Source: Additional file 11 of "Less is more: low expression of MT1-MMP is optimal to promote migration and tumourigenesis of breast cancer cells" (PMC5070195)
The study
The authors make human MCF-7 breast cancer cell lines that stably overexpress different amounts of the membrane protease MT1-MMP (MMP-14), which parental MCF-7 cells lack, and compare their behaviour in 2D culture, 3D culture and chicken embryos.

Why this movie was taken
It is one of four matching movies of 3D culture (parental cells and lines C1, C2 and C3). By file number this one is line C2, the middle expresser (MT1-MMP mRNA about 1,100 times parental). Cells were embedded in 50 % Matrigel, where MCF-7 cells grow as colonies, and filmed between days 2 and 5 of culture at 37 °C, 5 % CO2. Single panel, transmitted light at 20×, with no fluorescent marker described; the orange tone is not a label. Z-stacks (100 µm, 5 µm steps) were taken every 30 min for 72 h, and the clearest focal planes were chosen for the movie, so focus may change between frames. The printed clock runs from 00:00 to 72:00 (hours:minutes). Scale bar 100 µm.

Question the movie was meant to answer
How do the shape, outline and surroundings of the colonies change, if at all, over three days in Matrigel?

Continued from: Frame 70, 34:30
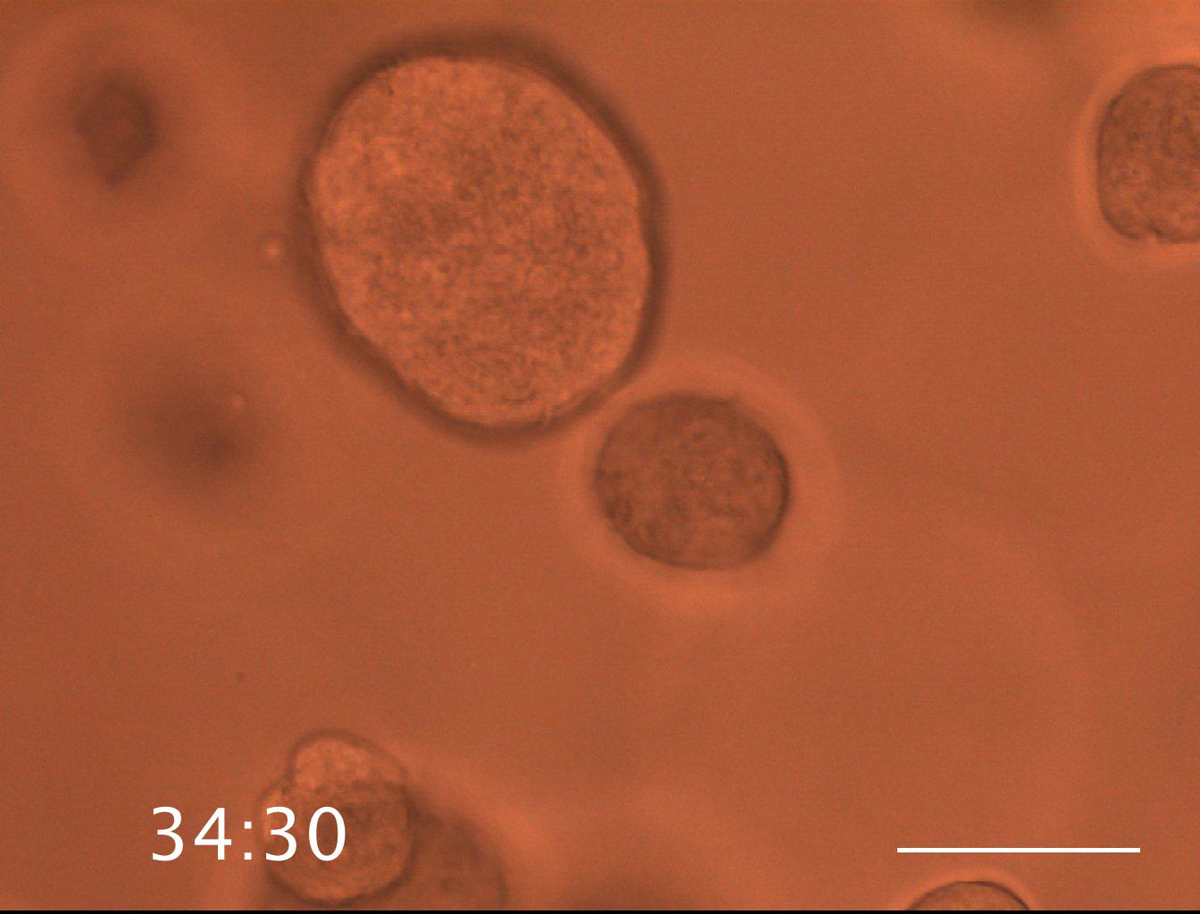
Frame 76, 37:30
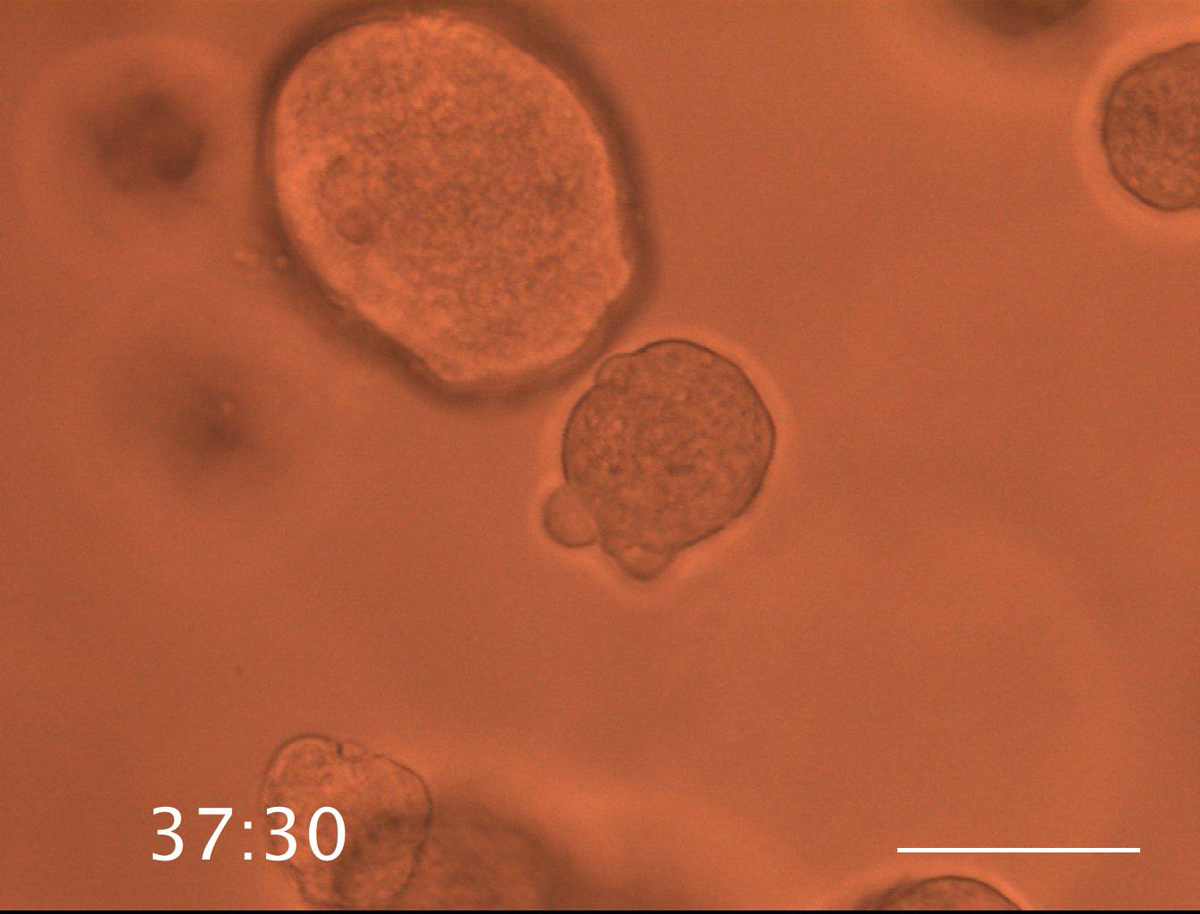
The fused colony and its neighbour now travel together without merging, while rounded lobes swell and shrink at both surfaces. Over three hours the fused colony shifts about 21 µm away from the neighbour, which follows about 17 µm; nearby gel particles hardly move. They almost touch at 36:00–36:30, yet no shared junction forms. A residual matrix layer, or a depth difference, probably keeps their cadherins apart.

Clear, rounded lobes of about 20–35 µm, the larger ones probably too wide for one ordinary cell, swell on the fused colony's far flank from 35:00, then appear over its face at 37:00 and fade by 37:30, suggesting colony rotation or reabsorption. On the neighbour, two ringed outlines lie over its face at 35:00, and lobes come and go within 30 minutes, too fast for most whole mitoses, with at least two protruding by 37:30. Cortical contraction driving large blebs, fluid-filled bulges or partial cell extrusion is probable. None visibly detaches.

The neighbour's apparent growth, from about 75 to 88 µm, is mostly sharper focus. The small blurred colony on the fused colony's far side also breaks into several lobes by 36:30–37:00. The irregular colony lengthens, and no track appears in the gel.

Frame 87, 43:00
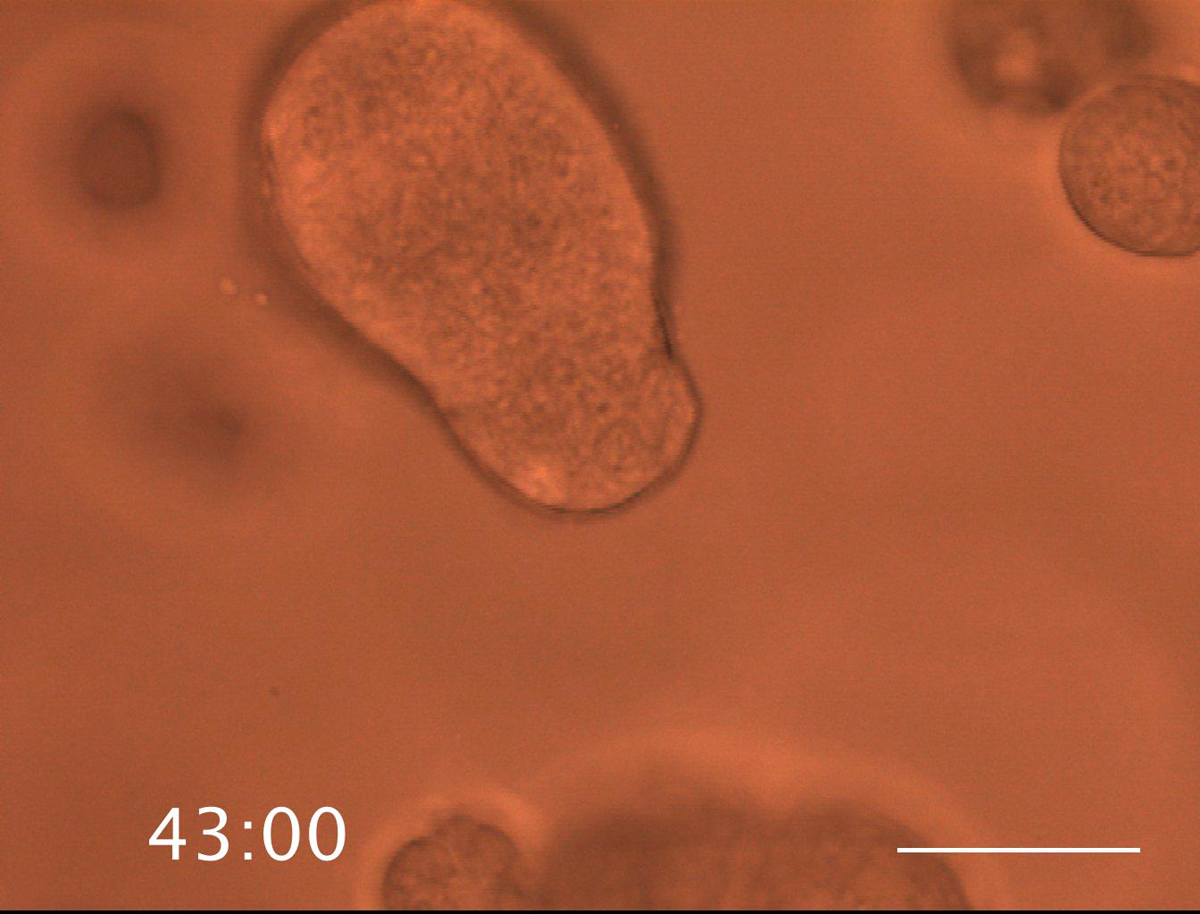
The fused colony has taken in its neighbour, its third coalescence, after two hours of drawing apart. From 37:30 to about 40:00 the neighbour edges away; it then reverses, covering about 24 µm by 42:00, when the outlines overlap. By 43:00 they share one pear-shaped contour, notched on one side, with a waist nearly as wide as the neighbour itself. A junction that broad within an hour suggests a depth difference or thin matrix layer had been the last barrier, after which cadherin contacts zipped and cortical tension began smoothing the outline.

The neighbour's many lobes dwindle to one by 39:30. It lies near the host, seems attached by a narrow neck at 40:00, and broadens into a cone pointing at the host by 41:00. It may have bridged the gap, though colony rotation could have placed it there.

The irregular colony moves about 45 µm toward bodies at the field's lower edge, where another crowded group overlaps; fusion there is unproven. Small particles beside the host shift 10–15 µm, possibly through gel deformation. No cell clearly escapes.

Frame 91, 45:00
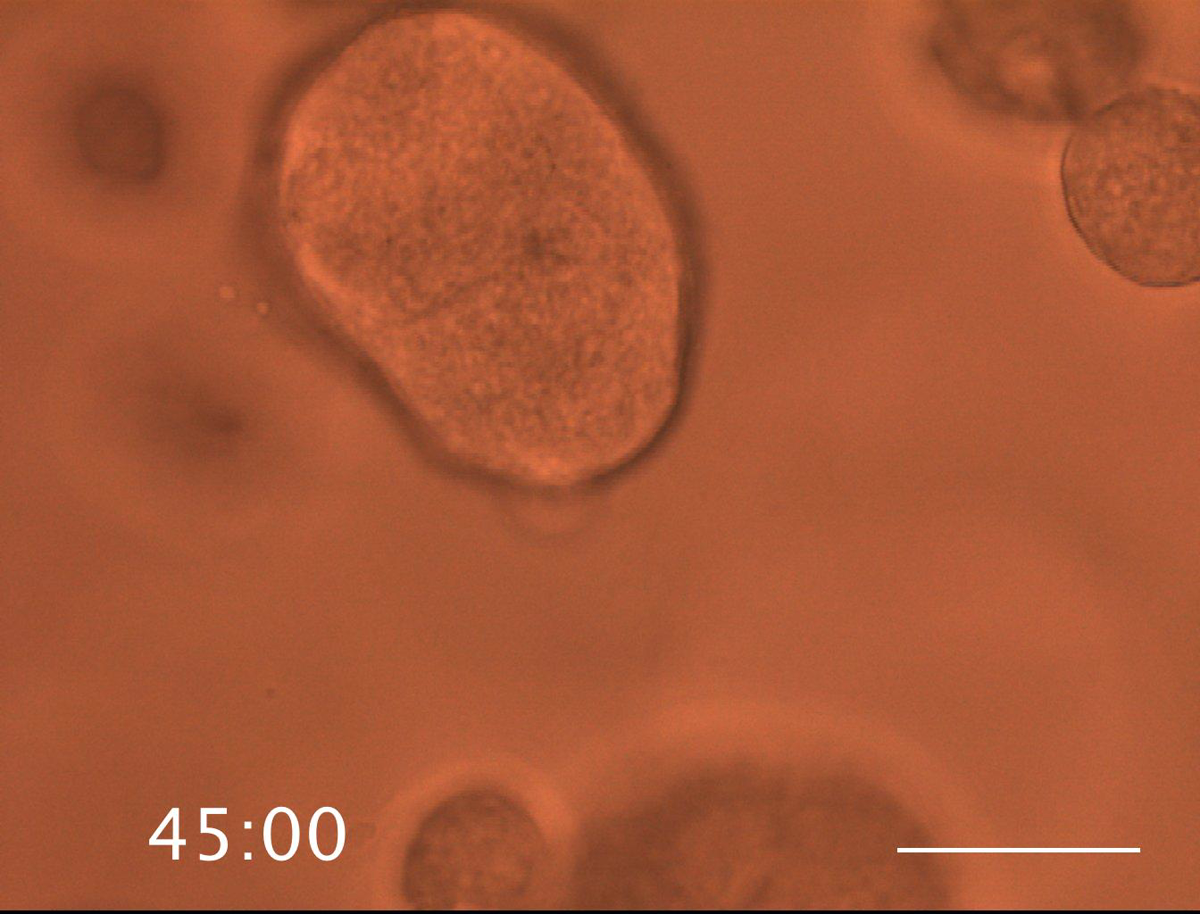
The merged colony finishes its third fusion by rounding up, as expected when cadherin-joined cells rearrange under cortical tension. The notch marking the former neighbour is almost gone by 43:30 and smooth by 44:00. The pear then shortens from both ends into a blunt oval, roughly 200 by 150 µm, with only a shallow hollow left on one flank. Gel particles beside it barely move, so neither drift nor bulk gel flow explains this. A faint oblique line inside by 45:00 may be a remnant of the junction, but cell borders elsewhere are unresolved.

As the tip retracts about 10 µm, a pale, defocused rounded body shows beyond it from 43:30 and extends slightly past the tip's earlier position. A large bleb, fluid-filled bulge or out-of-plane cell is possible; a vacated matrix pocket alone fits less well. It does not visibly detach.

The crowded lower group changes from two shallow domes to one, suggesting coalescence despite poor focus. The irregular colony rounds beside it, still distinct.

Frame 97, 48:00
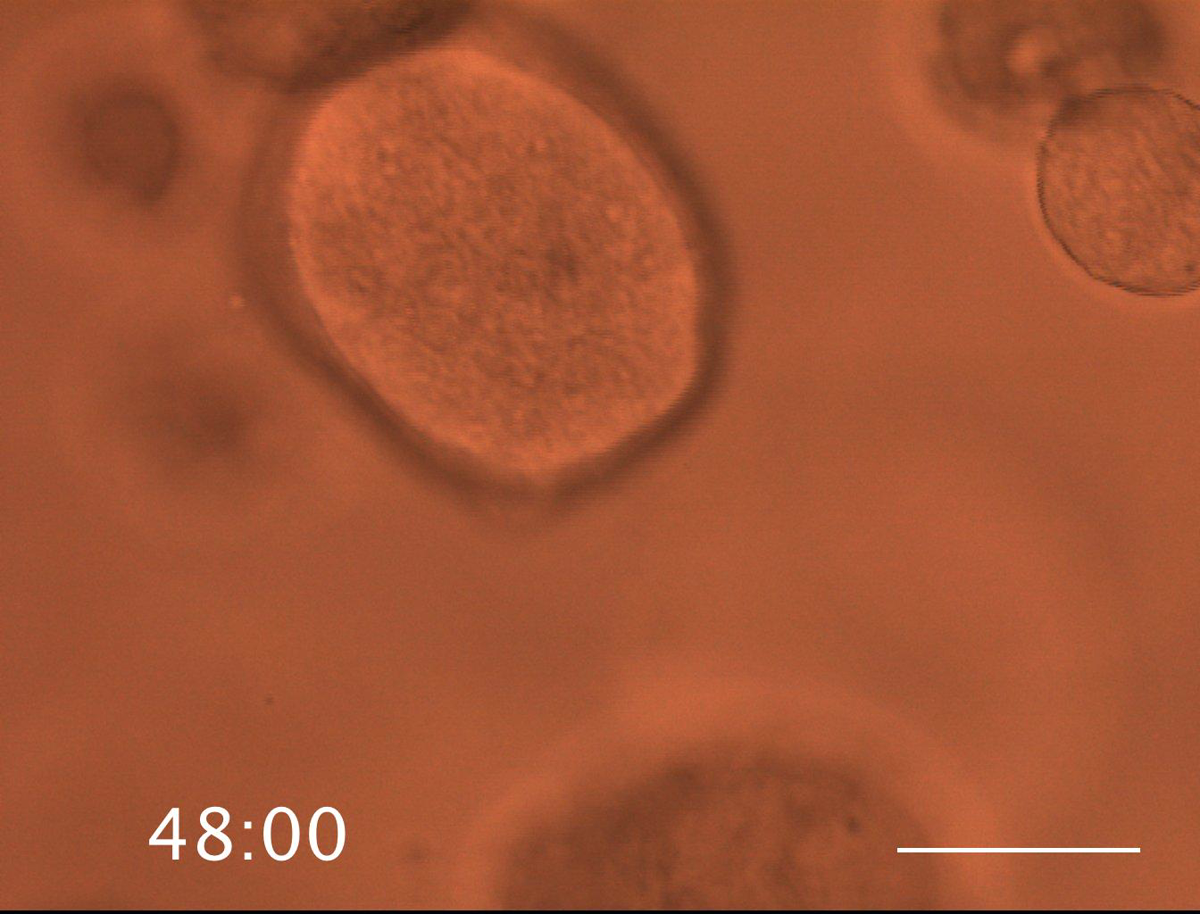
The merged colony keeps rounding up rather than sending cells out. Its upper end draws in about 15 µm and the flank hollow fills, leaving a blunt oval nearer 185 by 155 µm, while distant gel particles hardly move. Its oblique internal line is gone, consistent with mixing across the old junction, though refocusing could hide it.

The pale body at its tip is joined by a narrow neck at 46:00, then dims and flattens against the border, with a faint rounded outline still present at 48:00. Lasting over three hours, it outlives a typical bleb; a fluid-filled bulge or partly extruded cell that stays attached is likelier, and its dimming may be a change of focus rather than reabsorption.

The irregular colony meets the lower group by 45:30–46:00, shares a notched outline by 47:00, then disappears into one dome by 48:00, suggesting another coalescence, although part lies outside the field. A small blurred body remains near its former edge: a left-behind cell or debris.

At the right, a colony extends a transient bulge at 46:30 toward its defocused neighbour. Another blurred colony now overlaps the merged colony's upper end; contact is unproven.

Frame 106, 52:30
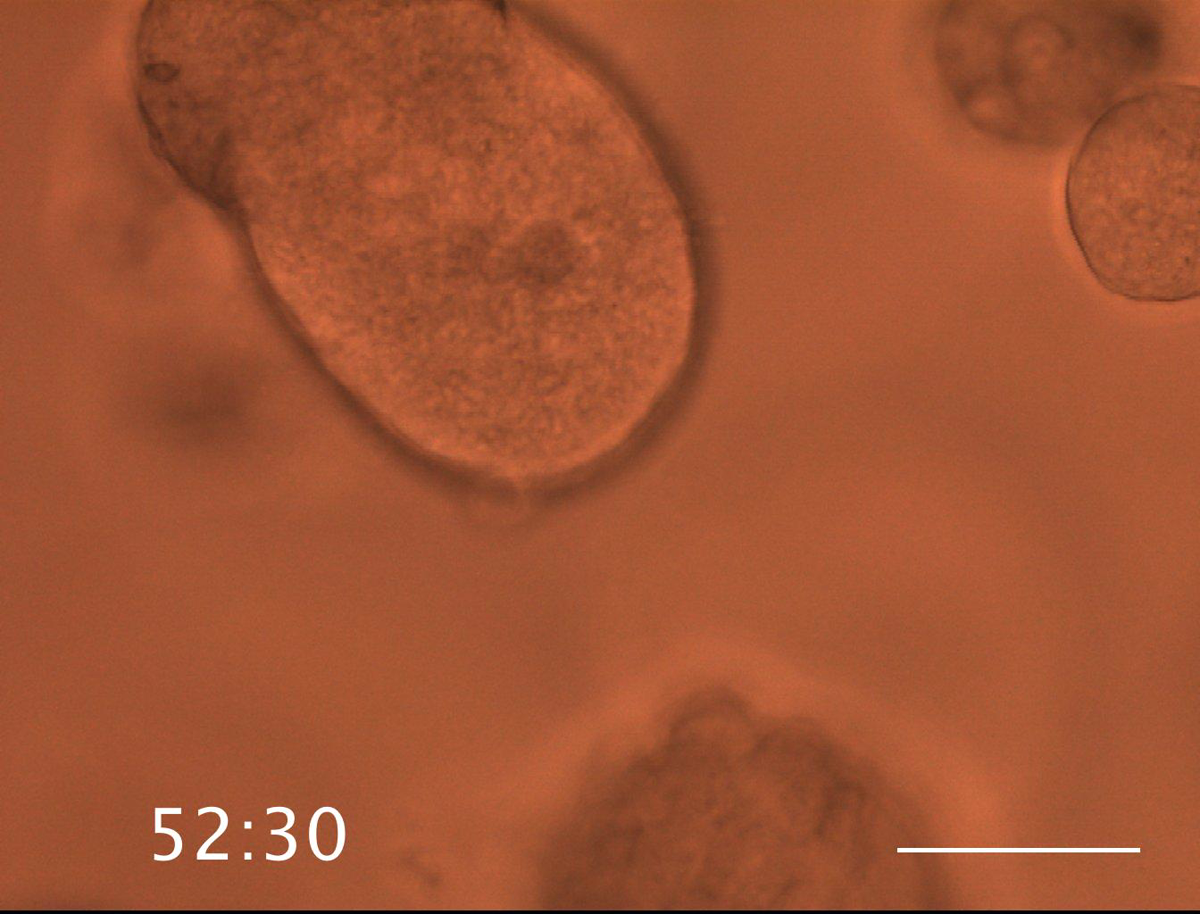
The merged colony joins a fourth partner, so the overlap seen at 48:00 was the start of a real encounter. The incoming colony comes into sharper focus by 50:00, meets its host at a sharp cleft by 51:00, and by 52:30 they share one textured mass with only a shallow notch on the visible flank. The visible boundary between them fades within about 90 minutes, consistent with cadherin junctions spreading and cells rearranging. The host's far end barely moves. Part of the partner lies outside the field, so total volume is unknown. A small blurred body beside it becomes hidden as they join; absorption is unproven.

A dark patch inside the host becomes distinct, about 35 µm wide. Dying core cells or a cavity are possible, as is an out-of-plane body.

The host's tip carries two pale bulges side by side at 49:00, and a cell-sized knob protrudes from its flank at 51:00 and is gone by 52:00, probably reabsorbed; a faint rounded body stays at the tip. The lower colony as a whole advances no more than about 10 µm toward the host, but a rounded lobe on its near surface pushes out a further 10–15 µm at 52:00–52:30, suggesting active bulging, though sharper focus contributes. No cell clearly escapes and no track appears.

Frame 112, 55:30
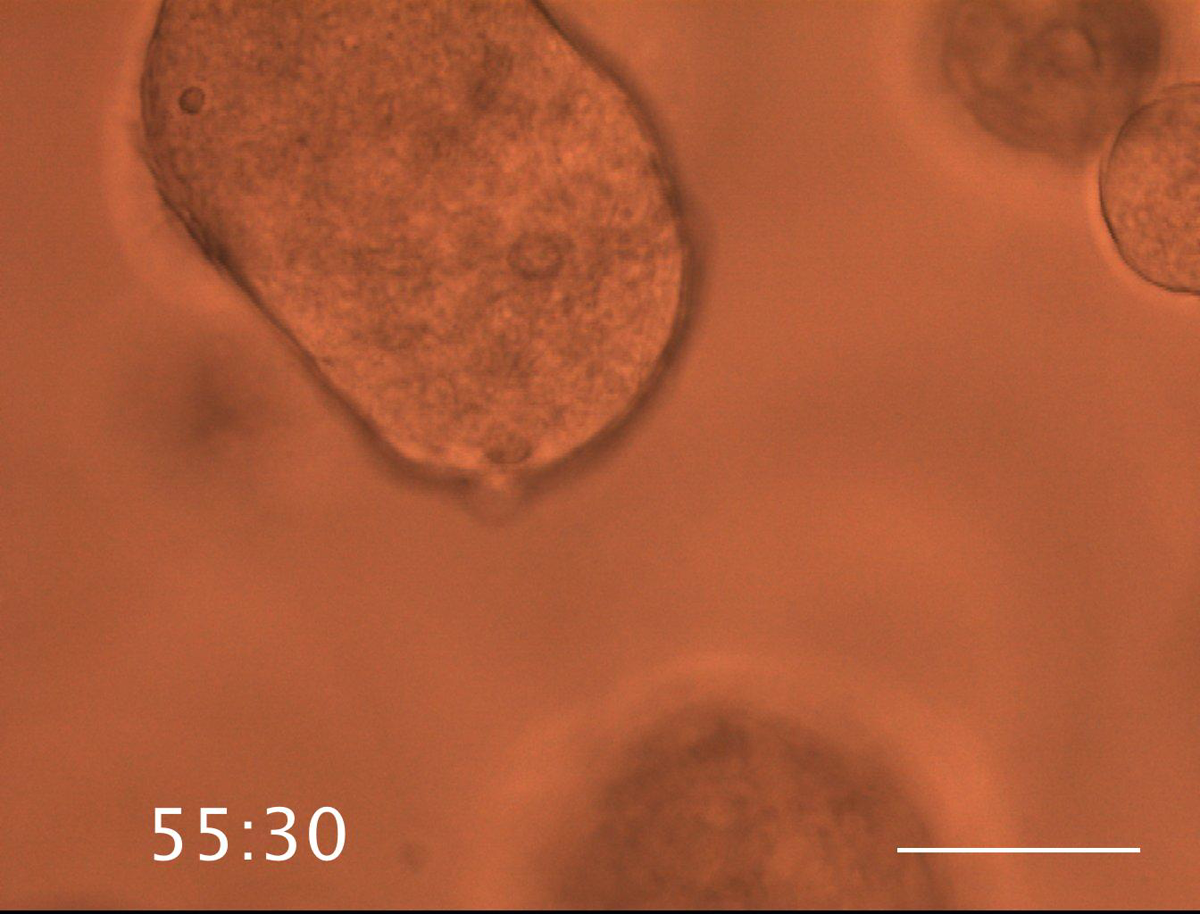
The merged colony completes its fourth fusion as cohesion and cortical tension pull the joined masses into one blunt oblong. The notch on its flank becomes shallow within the first hour and is nearly straight by 55:30, leaving a dark, rough streak, perhaps crowded cells or trapped matrix at the old junction. A small ring-like body in the partner shifts about 17 µm inward, mostly in that first hour, suggesting tissue moving toward the host.

The far tip is the active site. One pale bulge, roughly cell-sized, sharpens by 54:00, becomes two or more side by side at 54:30–55:00, then one again by 55:30. Such rapid turnover favours large blebs or partial extrusion. A rounded body now lies just inside the tip; reabsorption is possible but unproven, and none visibly detaches.

The host's dark patch resolves into a ring about 22 µm across: a small cavity, vacuole or rounded cell is likelier than a broad dying core.

The lower colony's lobes vanish within an hour, though defocus contributes. The sharp right-hand colony moves about 14 µm away from the host.

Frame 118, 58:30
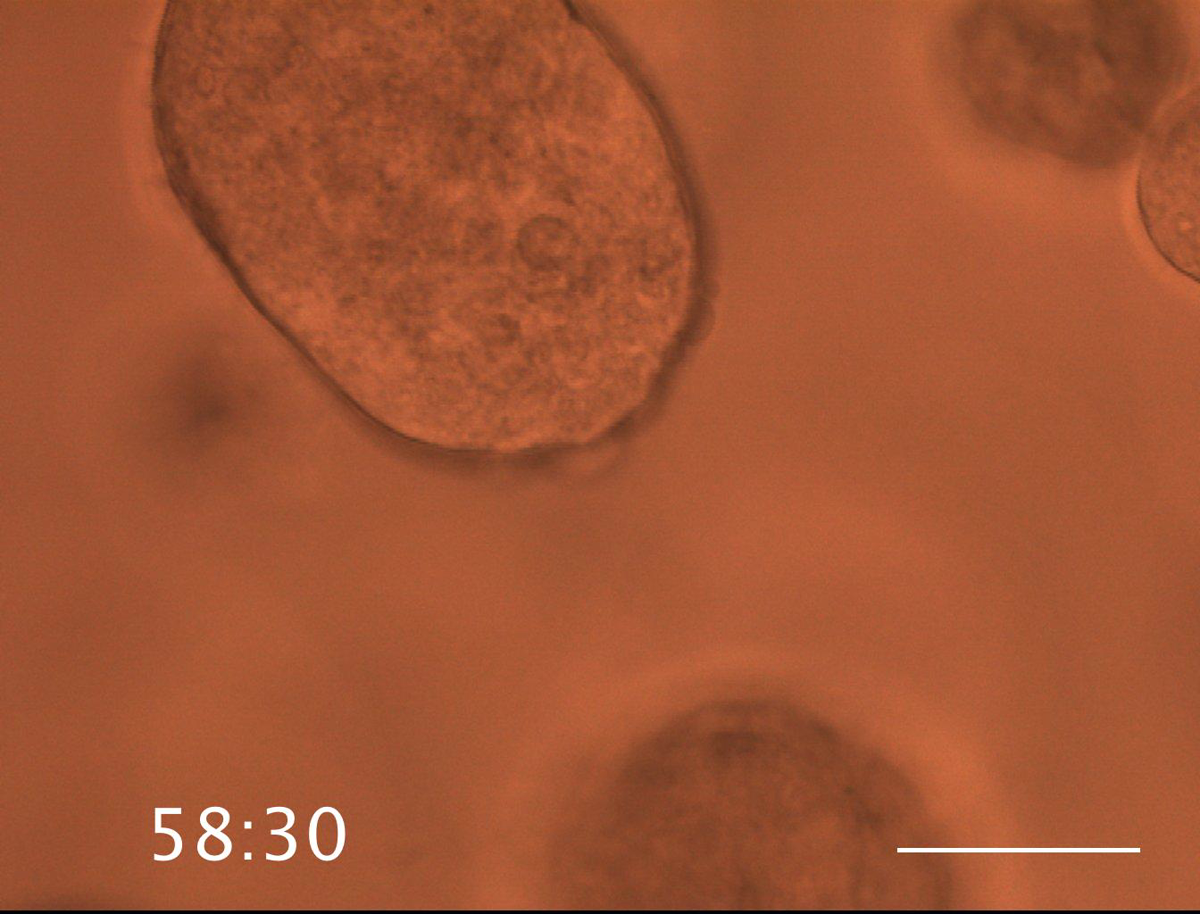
The merged colony keeps contracting its far end while surface bulging moves from the tip to the neighbouring flank. The tip draws in about 10 µm and the old junction's dark streak gives way to a smoother edge, as expected if cortical tension is still rounding the tissue; the blurred gel particle beside it stays put, so this is not drift. The tip bulge persists to 56:30, then flattens into the outline by 57:30. By 58:00 a rounded bulge under 20 µm wide appears on the flank, and by 58:30 it gives way to several shallow scallops. Large blebs or partial cell extrusion remain likely; none visibly detaches.

Inside, the ring persists almost in place for three hours, favouring a vacuole, cavity or dying cell over a mitotic one. A second ring near the flank sharpens at 57:00 and collapses to a crescent by 57:30, perhaps a bulge seen face-on.

The sharp right-hand colony retreats about 15 µm more and its blurred neighbour shifts the same way, suggesting a coupled pair. No track appears.

